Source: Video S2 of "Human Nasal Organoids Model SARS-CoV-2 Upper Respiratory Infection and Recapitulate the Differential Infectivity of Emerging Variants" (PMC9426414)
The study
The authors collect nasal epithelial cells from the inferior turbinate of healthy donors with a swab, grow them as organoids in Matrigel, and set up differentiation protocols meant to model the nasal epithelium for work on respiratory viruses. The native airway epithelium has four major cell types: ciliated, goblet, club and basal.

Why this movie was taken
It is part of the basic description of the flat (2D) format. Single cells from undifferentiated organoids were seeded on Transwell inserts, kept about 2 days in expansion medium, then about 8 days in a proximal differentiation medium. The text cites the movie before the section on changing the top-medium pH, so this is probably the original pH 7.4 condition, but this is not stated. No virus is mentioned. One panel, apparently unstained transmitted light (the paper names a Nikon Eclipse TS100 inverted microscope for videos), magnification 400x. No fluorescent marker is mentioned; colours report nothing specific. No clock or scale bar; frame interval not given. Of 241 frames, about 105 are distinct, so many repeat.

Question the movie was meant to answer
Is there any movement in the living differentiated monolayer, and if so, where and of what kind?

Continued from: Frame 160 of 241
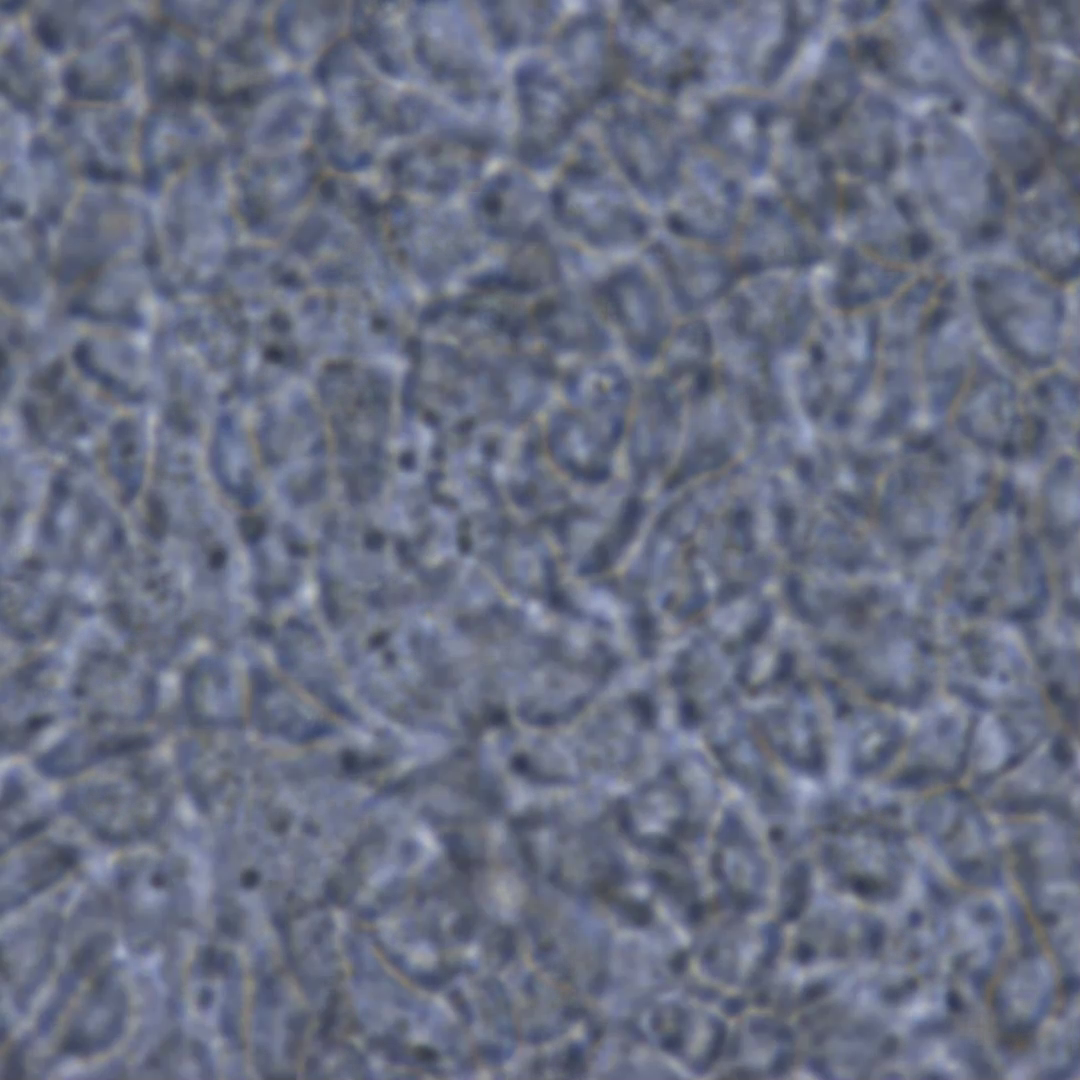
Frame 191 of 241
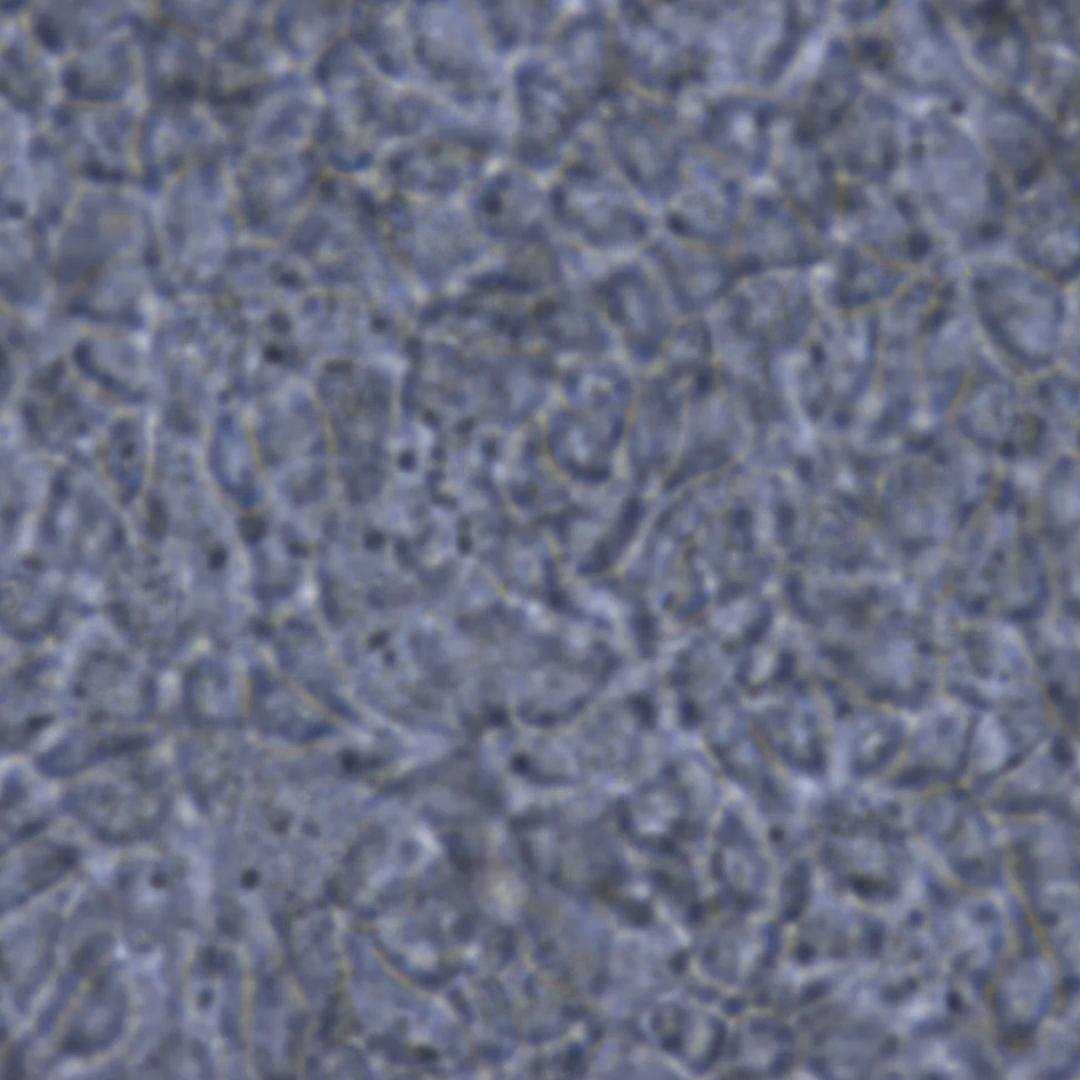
Ciliary beating continues at all the established patches, as vigorous as earlier, and in about ten of them the texture again swings back and forth within roughly two new images. Fast motion stays confined to the same patches, and the dark elongated cell keeps its weak, slower grain, so it still looks more like stirred cytoplasm than like a tuft of cilia.

Despite this activity, nothing is carried along: dark dots and borders hold their positions, and no speck travels from cell to cell. That is not surprising for a layer with ciliated cells over only about an eighth of its area and no shared rhythm. In human airways cilia cover most of the surface, and models of such tissue predict that both the distance and the straightness of clearance fall as coverage and alignment drop [PMC11092836]. There may also simply be no free particle at the right height to reveal a flow, so a weak current cannot be excluded.

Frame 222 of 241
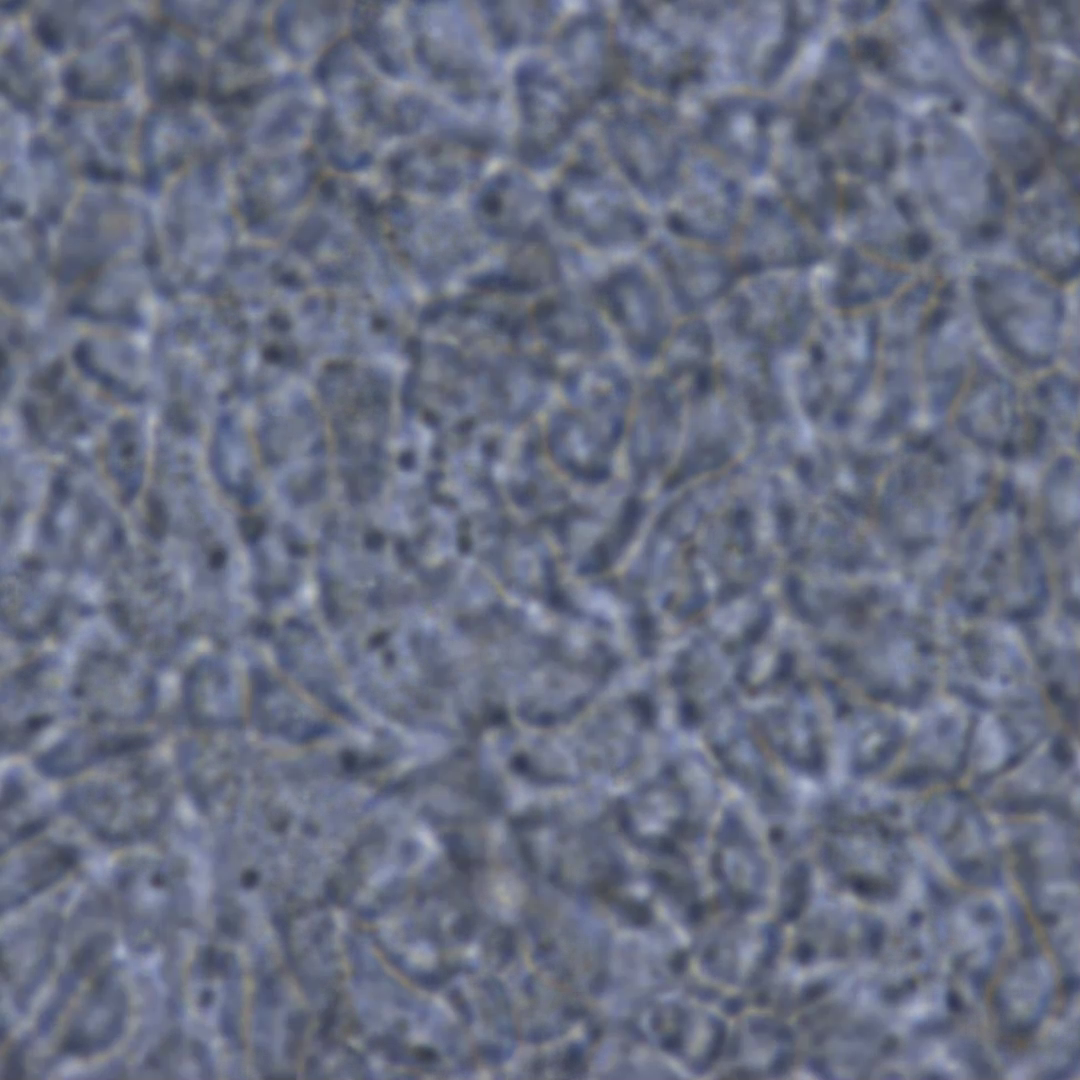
The population of beating cells remains stable: every patch seen earlier still shimmers, the strongest ones swing back and forth about every two new images, and the quiet cells between them stay quiet. Neither fatigue nor recruitment is visible. Cell type is thus fixed over this recording, as expected, because making the many basal bodies and axonemes of a ciliated cell takes far longer than a short video.

The neighbour of the rounded cell at the field's edge is one of these sites; its streaks change with every image while its border stays still. The rounded cell itself continues to show slower, weaker speckle, and the dark elongated cell changes faintly with no recognisable rhythm, so both are uncertain.

The dark dots remain fixed. The cilia are working, but too sparsely or too independently, or too far from any loose particle, to move anything visible. The direction of the stroke cannot be read, because each beat is caught in only two or three images.

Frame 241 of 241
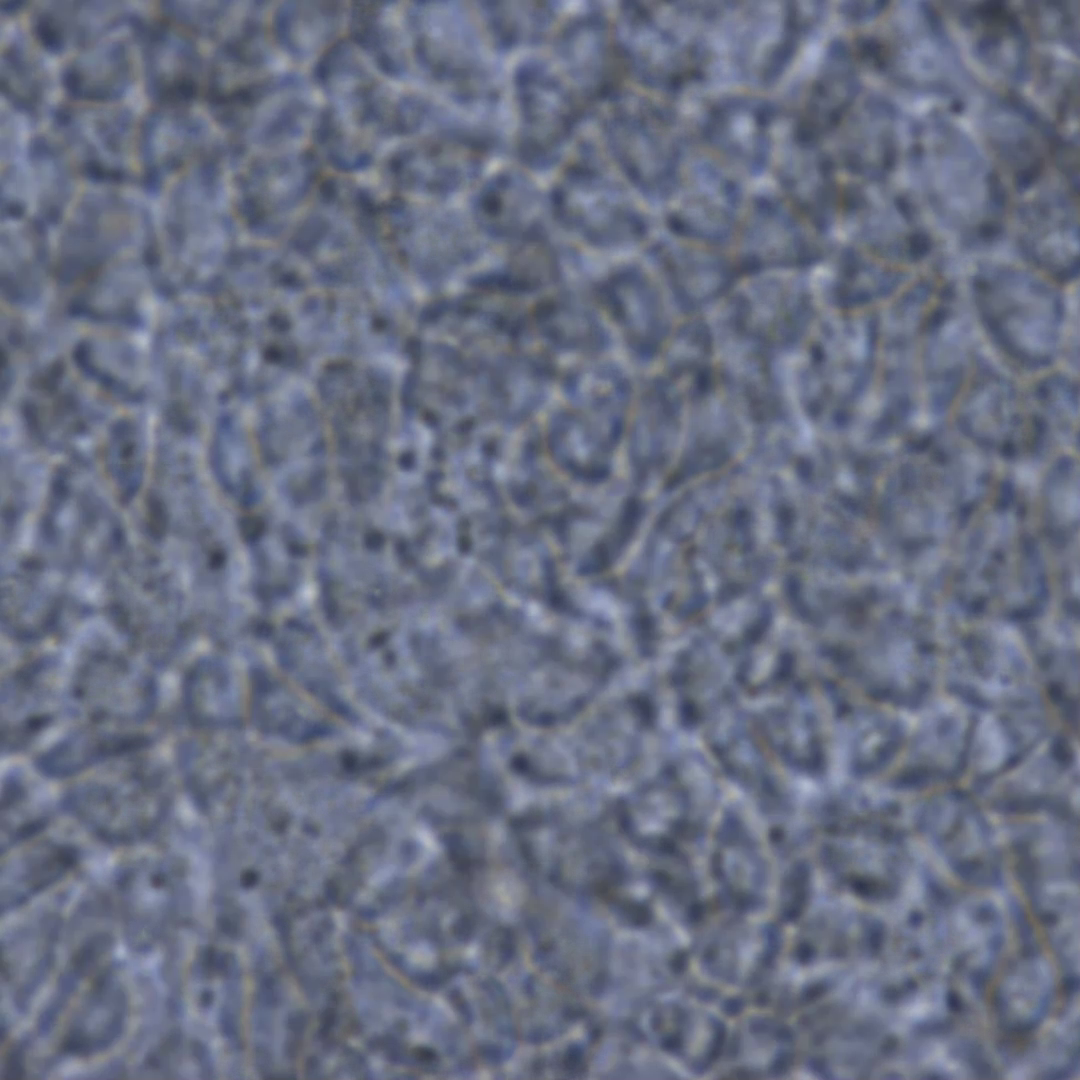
The epithelium ends the recording as it began, a confluent and anchored sheet in which scattered ciliated cells are still beating. The fast shimmer persists at nearly all the patches, and about ten of them still reverse on almost every other new image; borders, neighbours and dark dots are in place. One small spot at the field's edge, whose specks had always changed slowly and without rhythm, has become quiet, which fits granules coming to rest better than a ciliated cell stopping.

Many cells keep the rhythm they had in the first half of the movie, and neighbours still differ. Regular, cell-specific and lasting oscillation over a still cell body is the signature of motile cilia, and compression or granule motion would not give each cell its own stable beat. The single cells grown from organoids have therefore made working ciliated cells in the flat format. What they have not visibly achieved here is a common rhythm or transport. A faster camera would give the true beat rate and stroke direction, and added beads would show whether the cilia drive any flow.

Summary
The nasal epithelium here is a confluent sheet rebuilt from dissociated organoid cells, and a scattered minority of its cells carry beating cilia. Without a marker, the basal, club and goblet cells cannot be told apart.

From the first frames to frame 241 (real time unknown), about twenty-five fixed, cell-sized patches, together roughly an eighth of the field, shimmered with nearly every new image while the cells between them stayed almost perfectly still. Some patches probably hold more than one cell. In many the shimmer was regular, returning about once every two to three new images, and kept the same rhythm in both halves of the movie. Touching patches could differ in rhythm.

The sheet itself stayed anchored: cells kept their borders and neighbours, none visibly migrated, divided or was extruded, and dark dots did not drift. A speckled ring over a rounded cell at the field's edge broke up between about frames 122 and 127; its motion was slow and irregular, so it was probably granules or surface material rather than a beat. A brief change of grain over the whole field near frame 151 was re-encoding of the video.

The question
Yes, there is movement, and it is local, fast and rhythmic. It lies in patches scattered across the field, each staying over a stationary cell. Regular repetition, a rhythm particular to each cell and its persistence through the movie make ciliary beating the reading with high confidence for most patches. A few sites, including the dark elongated cell and the rounded cell at the field's edge, move slowly or without clear rhythm and may show only granules.

There is no movement of whole cells and no visible transport across the surface. Stroke direction cannot be read. The beat rate cannot be given in hertz, because the frame interval is unknown and so few images per beat could make a faster beat look slower.

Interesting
Neighbouring ciliated cells do not beat together. Two touching patches differed in rate by about 15 per cent in the apparent rhythm, and patches in different cells were largely uncorrelated. Each cell may set its own rate, with too little fluid coupling between sparse cells to bring them into step. Confidence is moderate, because sampling is close to the limit. High-speed imaging at rising ciliated-cell density would test whether coordination appears as coverage grows.

Active cells are mixed among quiet ones, though some active patches touch. In the airway, Notch signalling tends to make one of two adjacent cells secretory and the other multiciliated [PMC10202488], and blocking Notch while adding BMP4 raises ciliated cell numbers in nasal organoids [PMC8647008]. Whether it sets this mosaic is a guess; neighbour statistics over many fields, FOXJ1 staining and a Notch inhibitor would test it.

Beating without visible transport may reflect low coverage and poor alignment, since human airways are mostly covered by ciliated cells and models predict that clearance falls with coverage [PMC11092836]. It may also reflect a lack of loose particles near the cilia. Confidence is low to moderate; beads added to the top medium would separate these.

Cell contours appear to overlap, so the "monolayer" may be layered in places, perhaps with basal cells beneath differentiating ones. Confidence is low, since tilt or blur could mimic this. Confocal sections with KRT5 and ZO-1 would tell.

